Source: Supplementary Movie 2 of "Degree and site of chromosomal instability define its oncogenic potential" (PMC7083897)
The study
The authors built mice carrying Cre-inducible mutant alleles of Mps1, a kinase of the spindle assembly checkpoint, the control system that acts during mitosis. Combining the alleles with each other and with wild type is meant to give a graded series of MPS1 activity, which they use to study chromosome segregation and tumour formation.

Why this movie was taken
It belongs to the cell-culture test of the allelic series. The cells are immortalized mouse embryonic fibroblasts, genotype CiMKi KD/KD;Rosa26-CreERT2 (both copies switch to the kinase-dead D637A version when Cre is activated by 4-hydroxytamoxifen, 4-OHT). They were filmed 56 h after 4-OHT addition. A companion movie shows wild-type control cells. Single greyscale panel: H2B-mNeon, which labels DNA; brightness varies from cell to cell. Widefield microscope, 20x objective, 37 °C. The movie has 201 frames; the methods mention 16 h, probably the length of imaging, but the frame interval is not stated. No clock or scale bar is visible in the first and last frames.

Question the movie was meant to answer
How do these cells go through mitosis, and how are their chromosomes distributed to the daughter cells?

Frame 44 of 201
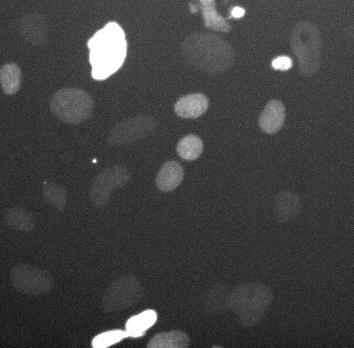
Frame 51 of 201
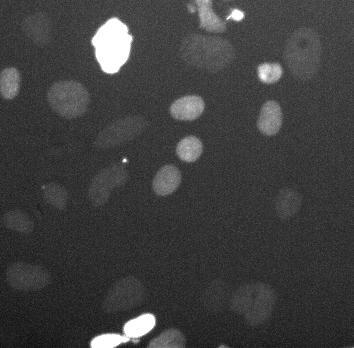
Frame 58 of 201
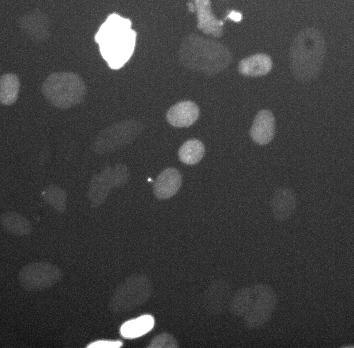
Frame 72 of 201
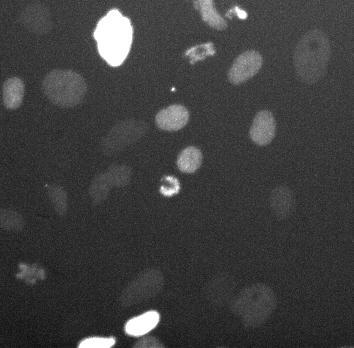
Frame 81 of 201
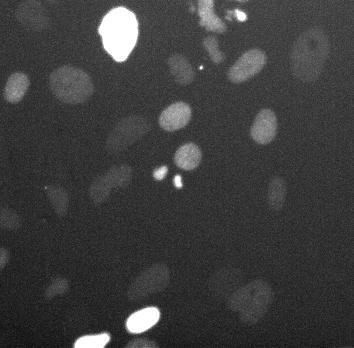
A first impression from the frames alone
Exit from hollow rosettes into one nucleus: possible monopolar exit when centrosomes have not separated. Seen: both cells form a hollow chromatin ring, contract it, then decondense as a single body with no sister emerging for over 90 frames. Established: checkpoint loss should still allow sister separation, so a single nucleus needs another explanation. Established: centrosomes can finish separating after envelope breakdown, and checkpoint delay provides time for this. Inference: in MPS1 kinase-dead cells, outcome may depend on how far centrosomes had separated at breakdown. Unseparated poles would give a monopolar rosette and one polyploid nucleus; separated poles would give a two-way split. This would explain two outcome classes in one genotype. Stacked sets, or cytokinesis failure with overlapping nuclei, remain possible.

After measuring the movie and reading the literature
Two of ten mutant mitoses end undivided
In one field of mouse cells with an inactive checkpoint kinase, 2 of 10 scorable mitoses (3 of 10 with a different-looking case) ended with one nucleus that kept all of the DNA label; whether a one-poled spindle caused this was not tested.

What cannot be settled comes first. The proposed cause, one-poled spindles from centrosomes that had not separated, needs a pole or microtubule marker, z-stacks and a rescue by delaying exit. None exists in these single-channel widefield movies, so the cause is untested.

What is seen is firm but small. In one mutant field, 2 of 10 scorable mitoses end as one nucleus. Cell A forms a ring at frame 39, contracts and reopens as one oval nucleus. Cell B does so from frame 98 and keeps a central hole. Total H2B signal is kept: A about 50k to 53k, B about 49k to 46-52k, while two cells that split give daughters adding up to the mother (42k to 22.5k + 18.6k; 52.5k to 22.6k + 30.8k). A drifting sister is therefore unlikely. B was measured only to frame 119 because it then meets a neighbour and the image edge.

A third cell, C, forms a bar, pinches into lobes and collapses into one lobed nucleus with its signal kept. This makes 3 of 10, but it looks like a failed two-way attempt, so one cause for all is unlikely. In the wild-type movie I saw none in about 22, counted once by eye; one body entering from the edge was not scored. With one field each, a genotype effect is suggestive only.

For a one-poled exit in B: chromosome arms point outward, no plate appears edge-on, and the compact mass is nearly round (aspect 1.03-1.13) whereas two cells that split exceed 2. Against: rings occur in cells that divide; a wild-type nucleus has a hole as deep as B's (0.17-0.43 against 0.22-0.35); A flattens to 1.46 and had a hole before mitosis but none after. Stacked sets with failed cytokinesis remain possible, and label conservation does not exclude them. I put a one-poled exit at about 50% for B and 35% for A.

The source paper's Fig. 1 and the passages read have no undivided class; its Supplementary Fig. 1 was unavailable. Both parts of the idea are in print: MPS1 depletion giving single genome-doubled daughters (PMC4808040), and unseparated poles plus lost checkpoint delay giving undivided exit (PMC11296703). What is left is a possible spontaneous example in mouse fibroblasts, for a centrosome marker to test.

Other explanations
(1) Bipolar set seen down the spindle axis, two sets stacked then fused or overlapping after failed cytokinesis. For: widefield sums both sets, so conserved label does not exclude it; early daughters can have holes (control). Against: no sideways separation seen in about 95 (B) or 158 (A) frames, though B partly overlaps a neighbour and the edge. About 30% for B, 35% for A.
(2) Sisters not separated, entangled, or a bipolar attempt that regressed. C looks like this. About 20% for B, 30% for A.
(3) One centrosome because duplication failed after MPS1 loss, rather than slow separation. Same H2B picture; it lies within the monopolar figure and cannot be separated from it.
(4) Existing ploidy or damage in T-antigen-immortalized MEFs. Not excluded as a predisposing factor.
(5) Sister lost by drift or focus: made unlikely by label conservation (A to 95, B to 119), with halving detected in E and G.
(6) Death: unlikely, because nuclei re-expand and persist.

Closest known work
PMC11296703 (eLife 2024, opened) is nearest, and tests the same mechanism: MPS1 inhibition in acentrosomal cells, or with Eg5 inhibition in cells with centrosomes, gives monopolar exit without division; acentrosomal cells give one mononucleate daughter, and proTAME rescues their bipolar division. Differs: human lines, drugs, imposed pole defect; its MPS1-inhibited control cells mostly divided in two (exact minority fraction not looked up).
PMC4808040 (Oncotarget 2015, passages opened): MPS1 depletion in H2B-GFP HCT116 gives aborted divisions with one daughter of duplicated genome. Same outcome, no imposed pole defect; different cell type; no pole explanation in the passages read.
PMC10822581 (passages opened): toroidal nuclei as an instability marker.
PMC13672370 (abstract opening only): genome doubling by slippage deforms nuclei.
From memory, not retrieved: farnesylation inhibitors giving donut nuclei through a centrosome-separation defect; a lead only.
LEFT AS NEW: two or three undivided exits in KD/KD MEFs, unmentioned in the source passages read.

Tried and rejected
First segmentation merged A with its neighbour (92k) and from frame 39 followed the neighbour instead of A; replaced in a check. Cell C was first measured with wrong coordinates or a contaminated box and redone. The ring as a monopolar marker: rejected, dividing cells show it. The lasting hole as a marker of monopolar exit or genotype: rejected, a wild-type nucleus is as deep and A lost its hole. Minutes were not used, because 16 h over 201 or 401 frames gives different intervals and none is stated.

